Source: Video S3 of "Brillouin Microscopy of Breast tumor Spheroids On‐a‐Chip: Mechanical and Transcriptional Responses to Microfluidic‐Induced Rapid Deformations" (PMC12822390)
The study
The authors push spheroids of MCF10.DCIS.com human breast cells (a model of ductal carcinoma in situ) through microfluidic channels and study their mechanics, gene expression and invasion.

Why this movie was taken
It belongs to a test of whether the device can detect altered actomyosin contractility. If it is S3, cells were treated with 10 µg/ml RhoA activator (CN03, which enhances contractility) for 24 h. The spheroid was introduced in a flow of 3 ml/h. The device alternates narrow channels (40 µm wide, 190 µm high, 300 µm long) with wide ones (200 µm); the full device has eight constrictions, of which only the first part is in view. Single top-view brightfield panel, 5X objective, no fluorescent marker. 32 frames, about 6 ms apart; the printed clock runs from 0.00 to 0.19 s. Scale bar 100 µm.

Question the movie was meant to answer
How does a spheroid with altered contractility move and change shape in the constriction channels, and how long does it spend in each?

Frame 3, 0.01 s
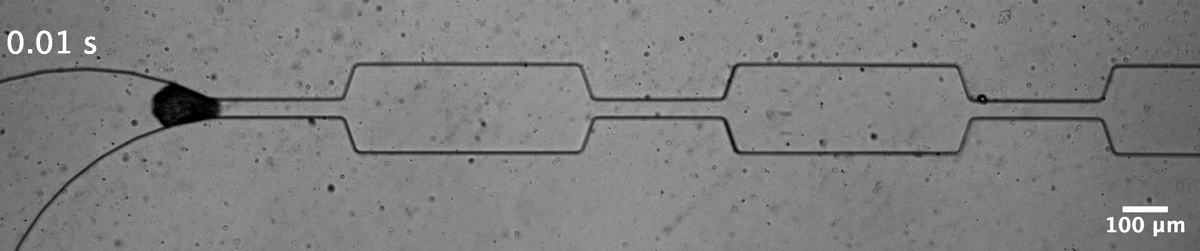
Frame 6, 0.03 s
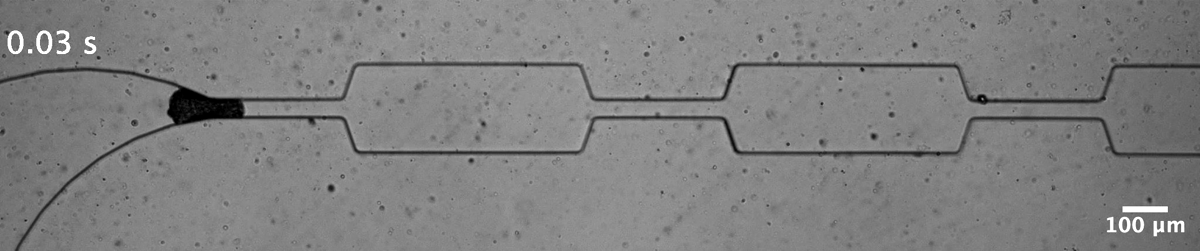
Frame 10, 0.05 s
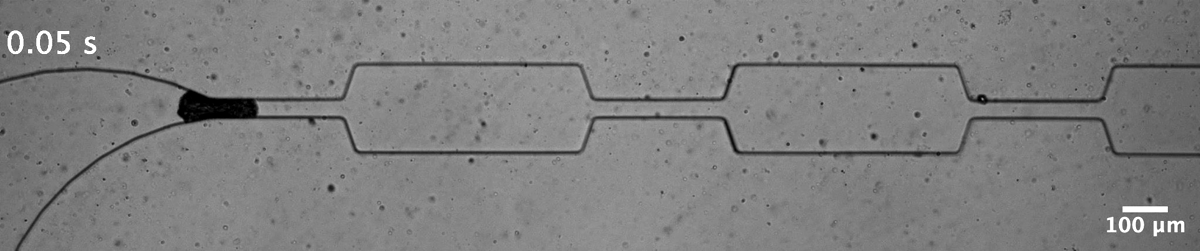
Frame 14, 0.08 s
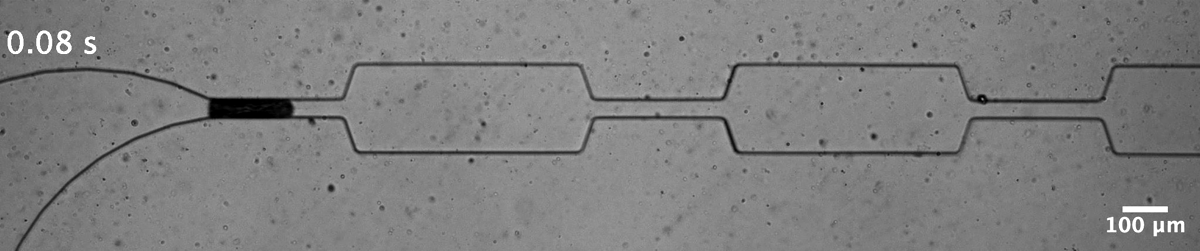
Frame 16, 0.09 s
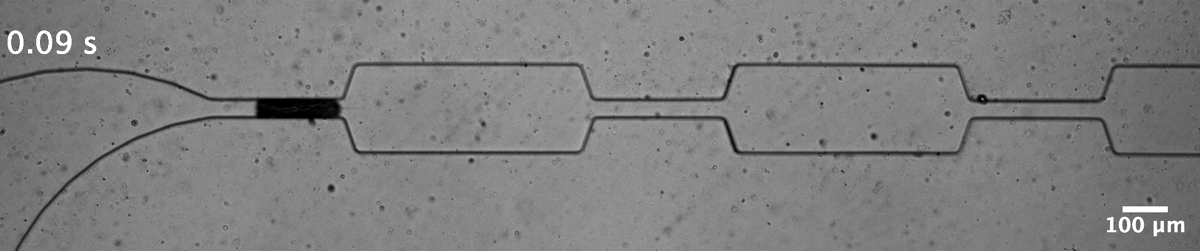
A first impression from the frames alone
Passage resistance falls once, after the first squeeze, then levels off. Seen: from wall contact to exit, the first passage takes about 90 ms, of which about 70 ms is entry. The second and third take roughly 30 ms each. The spheroid first meets a mouth about 115-120 µm wide, but reaches later mouths with a rear only about 65-70 µm wide. Inference: unrecovered elongation, or a one-time yielding of junctions or cell packing, does most of the work, and further squeezes add little softening. A cluster of tumour cells crossing serial narrow vessels might pay the main mechanical cost only once if the gaps come faster than it relaxes. Only one spheroid is shown, its treatment is uncertain, and the first mouth is an asymmetric funnel while the later ones are chamber outlets, so mouth shape is a confound.

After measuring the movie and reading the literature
First squeeze slowest, unless the spheroid turns sideways
Three balls of breast tumour cells all slipped quickly through a second narrow channel while still stretched from the first, but one of them then turned sideways and jammed for almost a second at the third.

The tests that would settle the cause cannot be run here: no pressure record, no spheroids of reduced width, no varied chamber, and three spheroids in all.

A spheroid squeezed into a channel a third of its width must change shape, which takes time. In this movie it spends 90 ms at the first constriction, 67 ms of that entering, then 26 and 30 ms at the next two. The first reader's numbers are right. The body is about 125 µm across before the first mouth; its uninserted rear at later mouths is about 70-80 µm.

The paper already reports this. Its text says spheroids jam in the first channel and, after shape adaptation, move faster; Figure S3 plots about 0.7, 0.07 and 0.03 s, with aspect ratio rising once and then flat. Single breast cancer cells behave alike, and HL60 cells that recover fully show no carry-over.

Does a cluster then pay only once? C1 was slower than C2 in 3 of 3 spheroids, but C3 was fast in only 2 of 3. All five end-on later passages took 12.5-34 ms. The one broadside passage, in s003, took 891 ms. There the spheroid had just passed C2 in 34 ms; it then turned from 12° off the flow to across it within two frames and met a mouth of the same form with a face about 128 µm wide. Its sliding speed fell back from 11.0 to 5.6 mm/s, near the 4.4 of C1. So the gain from two squeezes did not survive a change of orientation in this one case.

Unrecovered, oriented elongation is my best explanation, about 75%. Rounding in the traps takes 10-20 s, against about 10 ms between channels here. Evidence the other way: at equal rear width s003 narrowed far faster at C3 than C1 (22 against 204 frames), though more of the body was already inserted; sliding in C2 was faster at equal visible width; and the paper itself reports possible transient softening after one cycle. At equal front advance C1 and C3 took similar time, with an uncertain zero point. Some softening is therefore not excluded.

What turned the body is untested. I had suggested off-axis shear, but bodies 25 µm off axis in two other passages did not flip; frame 258 suggests a pivot on the sloping wall instead.

What is left as new is one event. I found no mention of it in the text, supplement and figures read, or in three weak searches. Figure S16 shows cycle-1 SDs above the means at C2 and C3, so slow later passages exist, cause unstated. Scoring arrival angle against transit time in the authors' recordings would test it.

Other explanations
(1) Lasting softening or junction yielding: about 15% as main cause. For: at equal rear width (42 to 34 px) s003 narrows in 22 frames at C3 against 204 at C1; main and s003 slide faster in C2 even with equal visible width; the paper reports lower C1 time on the second cycle and a lower Brillouin shift soon after one cycle, which it reads as transient softening. Against: the 852 ms re-entry, the reset sliding speed, and front advance from 18 to 41 px taking a similar time at C3 (259-361) and C1 (~130-235). The width comparison is confounded because more of the body is already inserted at C3 (tongue 44 against 10 px); the advance comparison depends on the zero point in the C1 funnel. A minor share is not excluded.
(2) Mouth geometry: about 5% as main cause of slow C1. C1 differs, but two step mouths within s003 give 34 and 891 ms.
(3) Drive pressure: about 5%; not recorded. The models give about equal drops per constriction.
(4) Debris at the s003 C3 mouth: weak; the wall spot lies downstream and the body is visibly broadside.
(5) Clock, splice or segmentation artefact: rejected.

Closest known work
NEAREST: PMC12822390 (source, opened): same device and finding, n up to 127, cause given as shape adaptation. Next: PMC7156718 (opened): single SK-BR-3 and MDA-MB-231 cells arrest mainly in the first of serial constrictions and cross later ones smoothly, credited to retained bullet-like deformation; single cells, no sideways re-jam in the passages read. PMC4778142 (opened): HL60 cells that fully recover between two constrictions show no carry-over in entry time or speed; this is the recovery control, in single cells. PMC6592940 (opened; no passage found on orientation or elongation): microgels clogging multiple constrictions. Not opened (search listing only): PMC10045894 (spheroid aspiration chip), PMC5446400 (sorting clusters by size and asymmetry).
LEFT AS NEW: only the single s003 event, a squeezed spheroid arriving broadside and jamming again. Three searches aimed at it found no match, but they were poorly targeted by the engine, so absence is weak evidence.

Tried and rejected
Duplicated or spliced frames: none. 'Levels off' tested in s001 (798, 13, 12.5 ms: holds) and s003 (fails at C3). Softening tested three ways in s003: matched rear width (for softening, confounded), matched front advance (no difference, zero point uncertain), sliding speed (faster in C2, reset in C3). Not measurable in s001 C2-C3: no fully inserted frame pair. Off-axis exit as the predictor of flipping: not supported; 25 µm offsets in two passages gave no flip, 37 µm in one did. s003 begins already jammed at C1, so its C1 time is only a lower bound (~1.5 s), and the three movies may differ in treatment and size.

